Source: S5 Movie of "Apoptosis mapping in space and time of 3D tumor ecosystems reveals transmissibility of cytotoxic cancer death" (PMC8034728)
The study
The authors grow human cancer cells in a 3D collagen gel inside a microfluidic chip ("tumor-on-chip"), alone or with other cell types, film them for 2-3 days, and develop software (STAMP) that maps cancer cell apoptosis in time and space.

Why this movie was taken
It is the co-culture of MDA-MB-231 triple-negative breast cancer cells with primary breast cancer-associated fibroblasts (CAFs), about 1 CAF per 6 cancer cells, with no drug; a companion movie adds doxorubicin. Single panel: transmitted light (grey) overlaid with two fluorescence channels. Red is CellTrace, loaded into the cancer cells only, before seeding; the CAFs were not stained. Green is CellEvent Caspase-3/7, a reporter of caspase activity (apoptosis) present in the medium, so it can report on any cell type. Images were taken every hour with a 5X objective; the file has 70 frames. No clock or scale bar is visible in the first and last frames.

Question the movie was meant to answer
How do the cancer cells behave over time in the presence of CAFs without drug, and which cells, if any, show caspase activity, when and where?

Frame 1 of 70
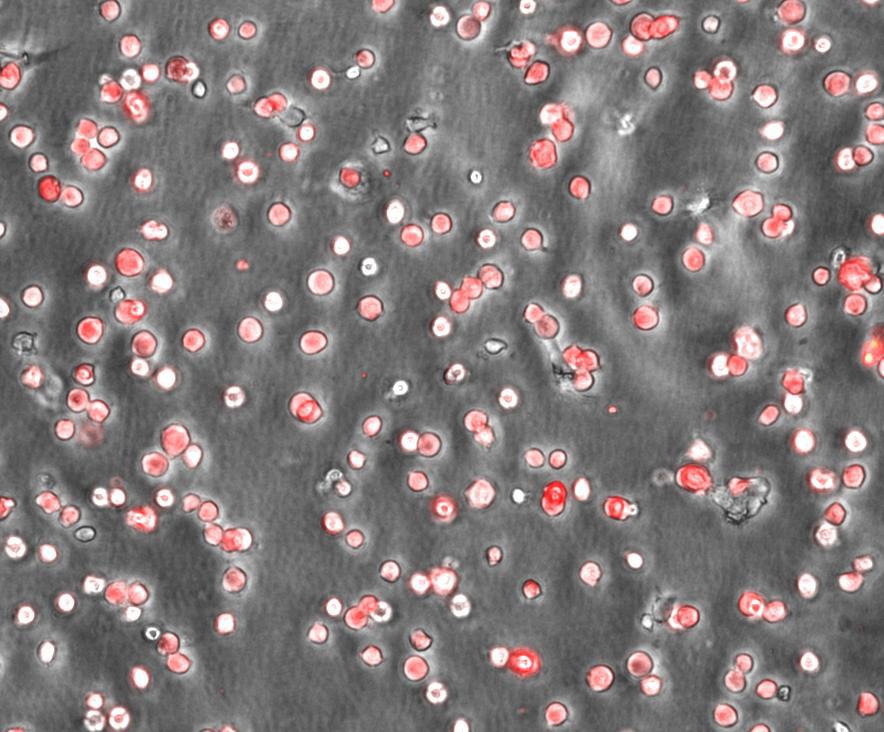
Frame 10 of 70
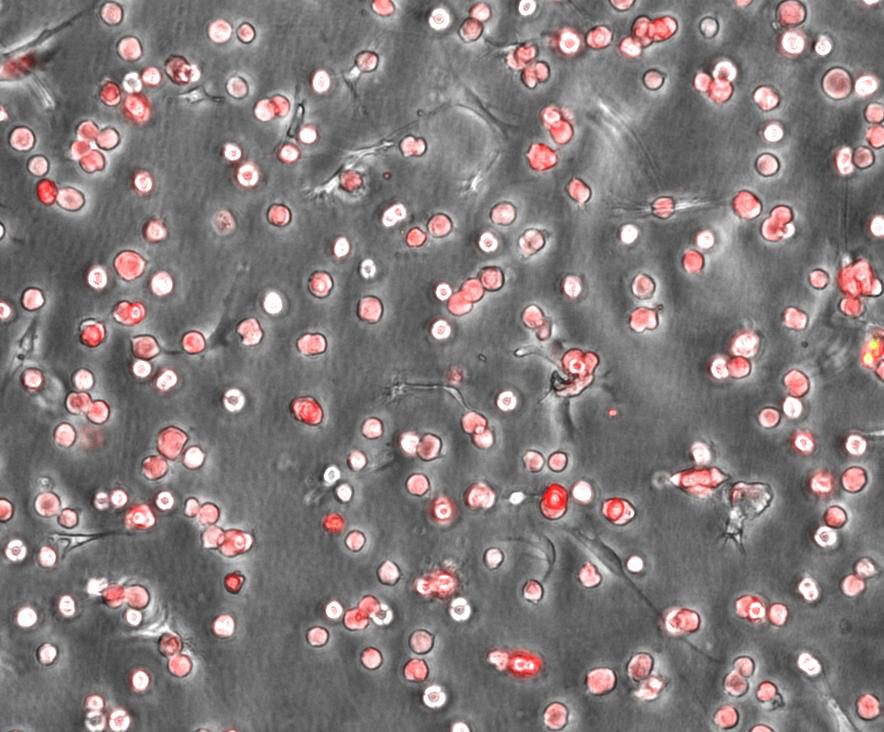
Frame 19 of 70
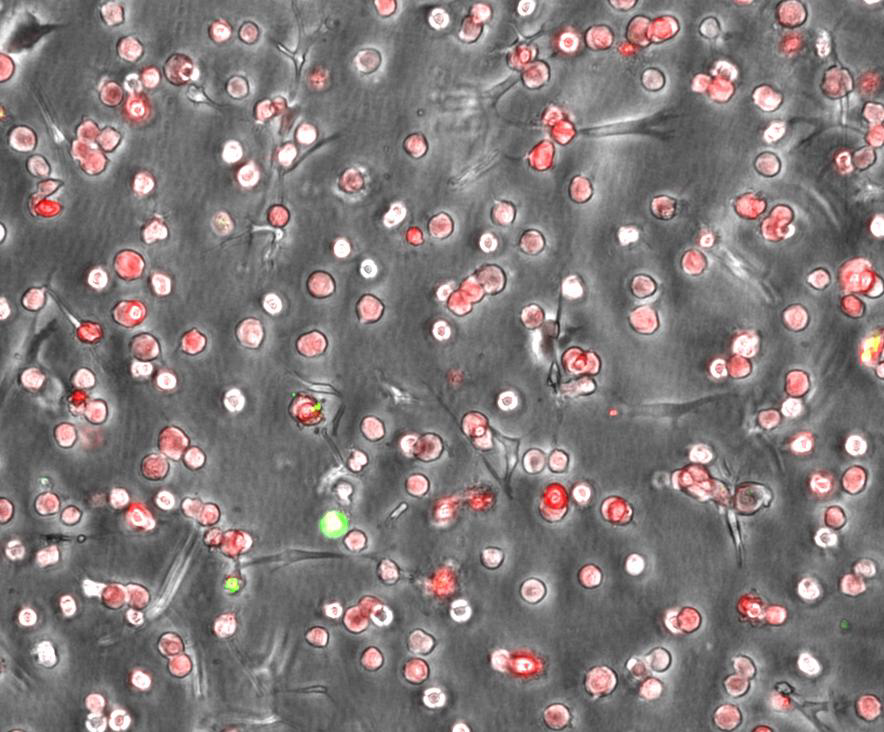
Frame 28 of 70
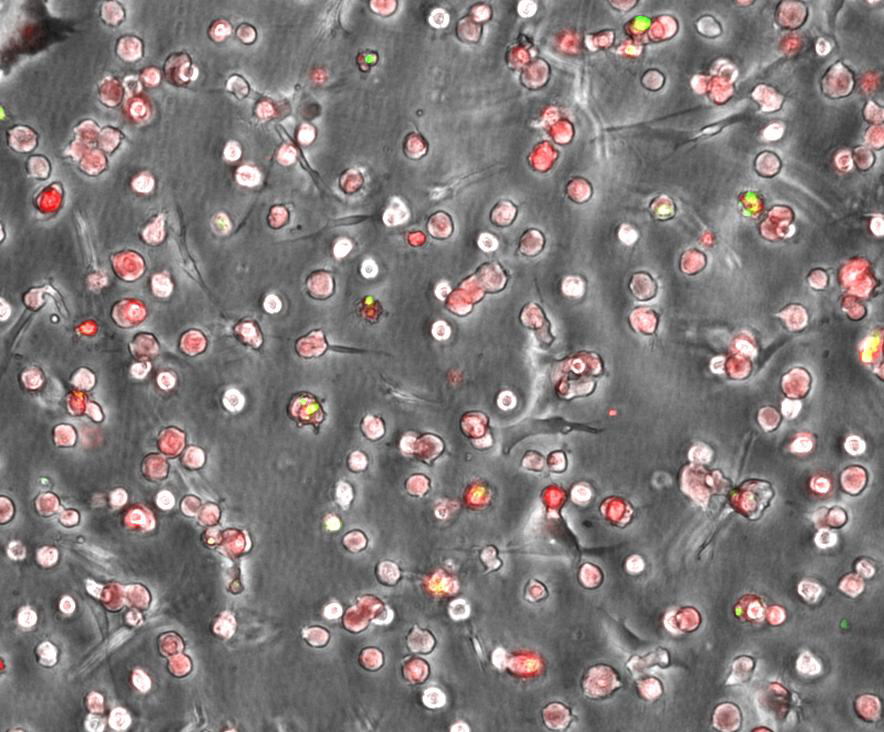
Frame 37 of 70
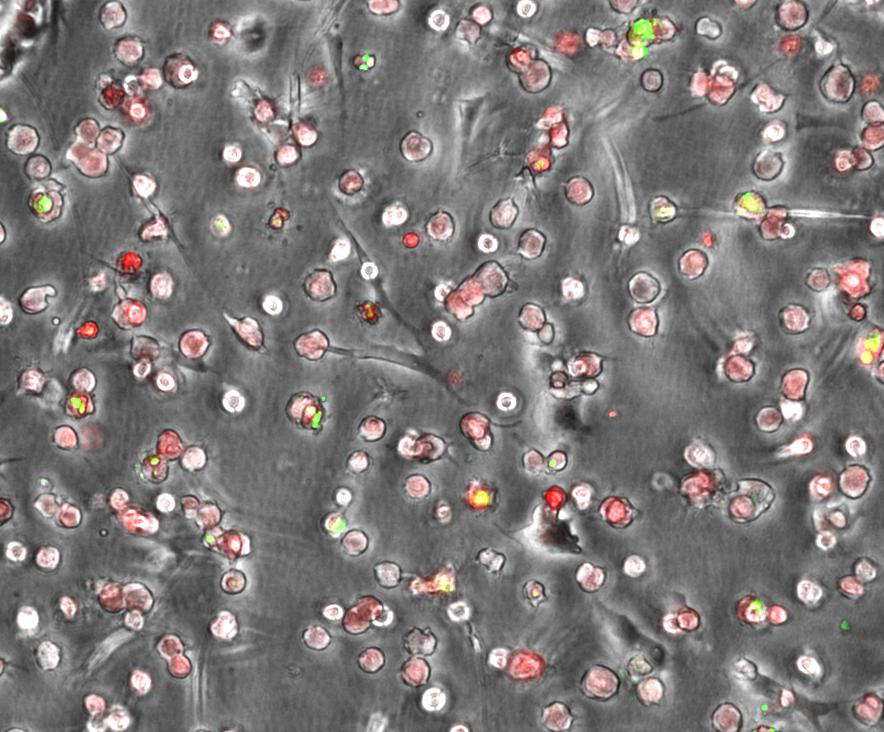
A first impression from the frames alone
Of two touching cancer cells, one loses nearly all CellTrace and enlarges while the other keeps its dye. Seen: both cells are labelled and similar in size at frame 1. The upper one becomes almost unlabelled and visibly wider by about frames 34-46, with no caspase signal and no visible division. The lower one stays clearly labelled to frame 70. From about frame 40 an unstained process comes down to the upper cell and appears to curve round it at frames 42-46. Inference: adjacent cells share illumination, so bleaching alone cannot explain the difference. Options are faster protein turnover with growth, failed or endoreplicative cycling, a leaky but surviving membrane, or dilution by swelling. The loss begins before the process arrives, so contact is unlikely to start it.

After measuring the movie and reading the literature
Touching cancer cells lose a dye unequally
Of two adjacent breast cancer cells in a gel, both nearly doubled in outline area, but the initially dimmer one faded almost out of view while its neighbour kept about half its displayed dye; this is probably ordinary cell-to-cell variation, exaggerated by a display that cuts off dim signal.

What cannot be tested comes first: there are no raw red frames, bleaching control, nuclear marker, z-stack or dye-exclusion test, so the cause of the fading is not established. What is seen is unequal displayed dye loss in one pair.

The pair sits at about (642,285) and (645,319) and can be followed for 70 frames. The upper cell's displayed CellTrace falls smoothly to 0.81 of its start at frame 21, 0.41 at frame 36, 0.33 at frame 46 and 0.05 at the end; the lower keeps 0.73 at frame 46 and 0.52 at the end. Neither activates caspase, and no division was seen. Fading is well advanced before the unstained process arrives at frames 39-46, so that contact does not start it.

The contrast in size is wrong. Rim fits give 351 to 722 px for the upper cell and 460 to 826 px for the lower. Enlargement is common: median 1.65-fold by frame 70 in 52 cells here, 1.81-fold in cancer cells alone. It does not predict dye loss in any of three movies. The cells were also unequal at frame 1; the lower was larger and about twice as bright.

Biology or display? The red layer is cut off at both ends. Red excess is exactly zero in most pixels, so dim cells drop out early, and a third of the lower cell's pixels are clipped at the start. In this movie 12 of 82 cells end below 0.10, and 5 of 31 close pairs are as unequal as this one. S1 (0/73) and S6 (0/90) have no such cells, but subtracting 15-20 grey levels makes 8-24% of them so.

Several results count against a display-only reading. The pair's profile is best fitted with no floor, and a floor of 10 leaves 0.29 against 0.69 at the end. Among 31 cells of similar starting brightness the upper cell is second lowest at frame 46 and lowest at the end. Position does not predict loss. So a real difference in rate is likely, its size unknown.

I therefore favour ordinary variation in loss of a protein-bound dye, exaggerated by display scaling (about 0.65). Loss of such label without division is known (PMC1950697), as is uneven retention in this line with another dye (PMC6267670). The source paper's passages and Figs 1, 2, 5 and 6 and the reviewer replies do not address it. That thresholded red tracking could lose such cells is inference.

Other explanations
1. Markedly faster protein turnover/renewal in U, beyond ordinary spread, 0.18. For: smooth early loss, second lowest at f46 of 31 brightness-matched cells, rim intact, no caspase. Against: L grows nearly as much yet keeps dye; growth and retention are unrelated in three movies; size of effect depends on the floor. No turnover measurement exists.
2. Leaky but surviving membrane or non-caspase damage, 0.06. For: no caspase, bleb at f36. Against: slow loss over about 60 h, dark rim to f70, and L blebs too at f49-52. No dye-exclusion test.
3. Failed or endoreplicative cycle, 0.04. For: large, no division. Against: it does not by itself remove bound dye. No nuclear marker; cannot be tested.
4. Swelling dilution alone, 0.03. Against: box-integrated signal falls to 0.05 while area only doubles, and L enlarges too. It can contribute only through the display floor.
5. Change of depth, 0.03. Against: the rim stays dark and sharp; a 5X objective has a large depth of field (established knowledge). No z-stack.
6. Fibroblast contact starts the loss, 0.01. Against: U is at 0.41 by f36, before the process arrives. Earlier unseen or soluble effects of CAFs are not excluded: S1, without CAFs, has no such cell, but S6, with CAFs and drug, has none either.

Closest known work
Nearest: PMC1950697 (opened), a CFSE model stating that label declines slowly by catabolism in labelled cells and fitting a decay rate. Same: loss without division. Differs: lymphocytes, flow cytometry, population level.
PMC6446909 (opened): CellTrace Yellow as a division dye. Same dye; differs: lymphocytes, flow cytometry, no imaging of non-dividing loss.
PMC11810107 (opened): larger cells degrade protein disproportionately fast. Would link size to label loss; differs: no live dye loss, and no size-loss correlation appears here.
PMC6267670 (opened): DiD-retaining subpopulation of MDA-MB-231. Same: uneven retention in this line; differs: membrane dye, over passages, attributed to slow cycling.
PMC6590889 (abstract opening only): fibroblast/MDA-MB-231 contacts in 3D.
Left as new: only a per-cell, time-lapse example of unequal CellTrace Yellow fading between adjacent, enlarging, caspase-negative cells (1 pair), with its rate unknown.

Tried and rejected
- Other pairs in the upper left of the full frame, e.g. (140,345)/(137,367), (295,120)/(307,137), (545,155): do not match the description.
- First ring tracker drifted off the cells; discarded. Rim tracer too large for U at f2-15; its areas there not used. Ellipse fits used instead.
- Growth as a cause: no correlation in main, S1 or S6.
- Illumination/position: no significant relation in main (y p=0.47, x p=0.07); S6 has a weak one in x (p=0.049).
- Are close pairs special? Pairs under 40 px are more alike than random pairs (5/31 vs 24% differing by 0.94 or more at f46), but close pairs share part of the measuring disc, which biases them towards agreement.
- 'Dim start alone': rejected, U is 2nd lowest of 31 brightness-matched cells at f46.
- Survey limits: 82 of 175 detected cells used; caspase-positive, drifting and heavily clipped cells excluded; the 12 cells below 0.10 were not individually checked for survival or focus.

